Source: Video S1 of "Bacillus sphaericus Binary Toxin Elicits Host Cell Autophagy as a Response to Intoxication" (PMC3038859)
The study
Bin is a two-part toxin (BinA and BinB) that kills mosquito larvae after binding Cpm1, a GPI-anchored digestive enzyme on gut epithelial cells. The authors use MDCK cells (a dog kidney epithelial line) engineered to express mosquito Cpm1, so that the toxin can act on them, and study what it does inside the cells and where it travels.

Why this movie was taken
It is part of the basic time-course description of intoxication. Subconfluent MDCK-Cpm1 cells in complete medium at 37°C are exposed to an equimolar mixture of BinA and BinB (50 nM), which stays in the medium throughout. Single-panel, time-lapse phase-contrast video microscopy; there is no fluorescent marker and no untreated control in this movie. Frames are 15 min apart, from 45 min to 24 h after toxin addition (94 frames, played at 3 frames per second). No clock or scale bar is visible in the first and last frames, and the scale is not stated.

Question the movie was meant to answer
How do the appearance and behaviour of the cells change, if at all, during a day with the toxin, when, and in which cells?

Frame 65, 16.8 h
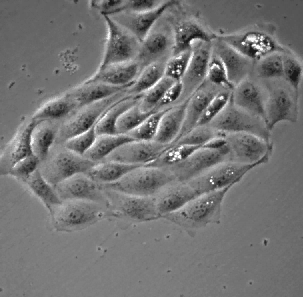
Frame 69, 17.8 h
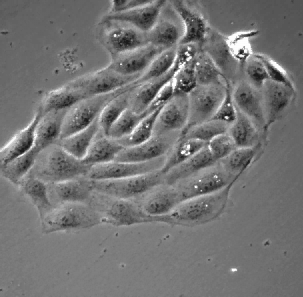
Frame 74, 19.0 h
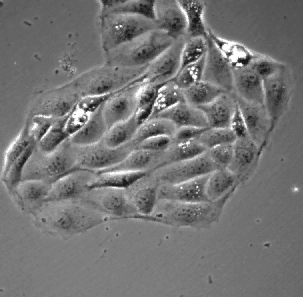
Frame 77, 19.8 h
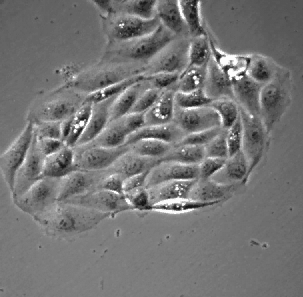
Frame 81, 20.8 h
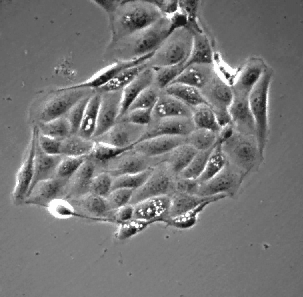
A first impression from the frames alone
Daughters fill with bright vacuoles within about half an hour of cytokinesis, from mothers that looked nearly clear. Frames: flat mothers showing only fine granules or small dots (14.8-15.2 h, 16.8 h, before 21.0 h) give daughters crowded with large bright bodies by 16.5, 18.5 and 21.5-22.0 h. The vacuoles persist and enlarge after the daughters respread, so rounding optics alone do not explain them. Established: endocytic recycling and membrane traffic are reorganised during mitosis and restart around cytokinesis. Inference: mitotic exit may return a previously adapted cell to a toxin-sensitive state, or a burst of membrane return may swell endolysosomal or autophagic compartments. The background predicts toxin damage, not damage timed by the cell cycle. The link is not strict, because some divisions give clear daughters.

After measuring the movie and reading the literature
Some toxin-treated cells fill with vacuoles after dividing
Late in a day with a mosquito-killing toxin, 6 of the 14 clear cell divisions scored in this movie gave daughters filled with large vacuoles within about an hour, an effect the source paper already reports and names "post-mitotic vacuolation".

Two tests are missing: no movie of dividing cells without toxin is available, and I could not compare vacuole onset with random times over whole lineages. The link to division rests on individual cells here and on the paper's own count.

In this Bin-treated sheet, 6 of 14 divisions scored with confidence between 15.75 and 22.75 h gave daughters with large vacuoles (11 of 12 daughters); 8 gave clear daughters or a few passing dots. Three further doubtful divisions were clear. The effect is therefore real but followed a minority of the divisions I could score. All four events named by the first reader are present.

The 16 h pair is the cleanest: the mother has 0-6 px of bright bodies at 14.5-15.25 h and her upper daughter 109-123 px at 16.25-16.5 h, with bodies still there after respreading. The 18 h and 21.25 h pairs keep growing for about an hour. In Video S2, cut from this movie, the second cell stays at 0-1 bodies while its neighbour divides and fills, then fills at its own division. The independent S3 (2 of 3 divisions) and S4 (1 of 1) repeat it, though both were chosen by the authors to show it.

Evidence against a strict rule: small bodies appear before cytokinesis in three mothers; the 19.0 h mother held large vacuoles beforehand; one bottom cell vacuolated with no visible division. My area measure also reads halo, since a clear rounded control scores 90-153 px, so images decide there.

The paper reports all this as "post-mitotic vacuolation", shows two of the same divisions in Fig 3B and plots its share of vacuolated cells rising to about 70-75% at 24 h. That plot and my count have different denominators and do not conflict. The authors propose that autophagy, which reverses the vacuoles, is shut down in mitosis. Independent work supports repressed autophagosome synthesis in mitosis, but the cause was not tested in dividing toxin-treated cells, and vacuolation in starved cells and the many clear divisions speak against a simple version. The reader's idea of return to a sensitive state agrees with the paper; the membrane-return burst is less likely but not excluded.

The unequal sisters of 15.75 h, one pair in six, are the only unreported hint I found, and too thin to count as a finding. The result is already in print in its source.

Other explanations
1. Membrane-return burst at mitotic exit (reader's second idea). For: rapid enlargement at and after cytokinesis. Against: onset during rounding in B, D and S2 cell 2; vacuoles lack Rab4 and Rab5; most divisions clear. About 0.2 as main cause.
2. Fusion or redistribution of small lysosomes already present in the mother. For: granules in mothers, small first bodies, vacuoles already in the 19.0 h mother. Against: bodies enlarge and persist after respreading. About 0.2 as main cause.
3. Optical halo or rounding. Against: discrete bodies persist an hour or more in respread cells; rounded control K emerges clear. Below 0.03.
4. Chance alignment with ongoing vacuolation. For: 8 of 14 divisions do not vacuolate, one bottom cell vacuolates without visible division, one mother was vacuolated first, and no random-time test was run. Against: S2's second cell, S3, S4 and the paper's three-experiment count. About 0.07.
5. An ordinary division effect without toxin. Not excluded by any movie; about 5% of cells vacuolated at time 0 in Fig 3A is the only hint against it. About 0.05.

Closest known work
Nearest: PMC3038859 (the source, opened in passages): same cells, same movie, same claim. Nothing in the finding itself is left as new; only the clear-division count and the single unequal sister pair go beyond the passages read.
PMC7138195 (opened): autophagosome synthesis is repressed in mitosis through CDK1 and restored after division; no toxin, no vacuoles.
PMC9387486 (opened, review): cites the source for vacuolation and autophagy; passages found say nothing about mitosis.
PMC8073846 (opened): Bin in human liver cells; passages found do not mention division.
Searches found no other toxin with post-mitotic vacuolation.

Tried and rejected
- Whole-frame bright-spot count rises late (172 at 16 h to 328 at 24 h) but mixes halo, debris and more cells; not used.
- Fixed-window top-hat area fails on rounded cells: clear control K scores 90-153 px from halo.
- Division tally (a check with) narrowed my first wording: vacuolation followed a minority of scored divisions, 6 of 14.
- Randomised-onset test not run: 15 min steps, 303x297 px and crowding prevent full lineages.
- Optical rounding artefact rejected by persistence after respreading.

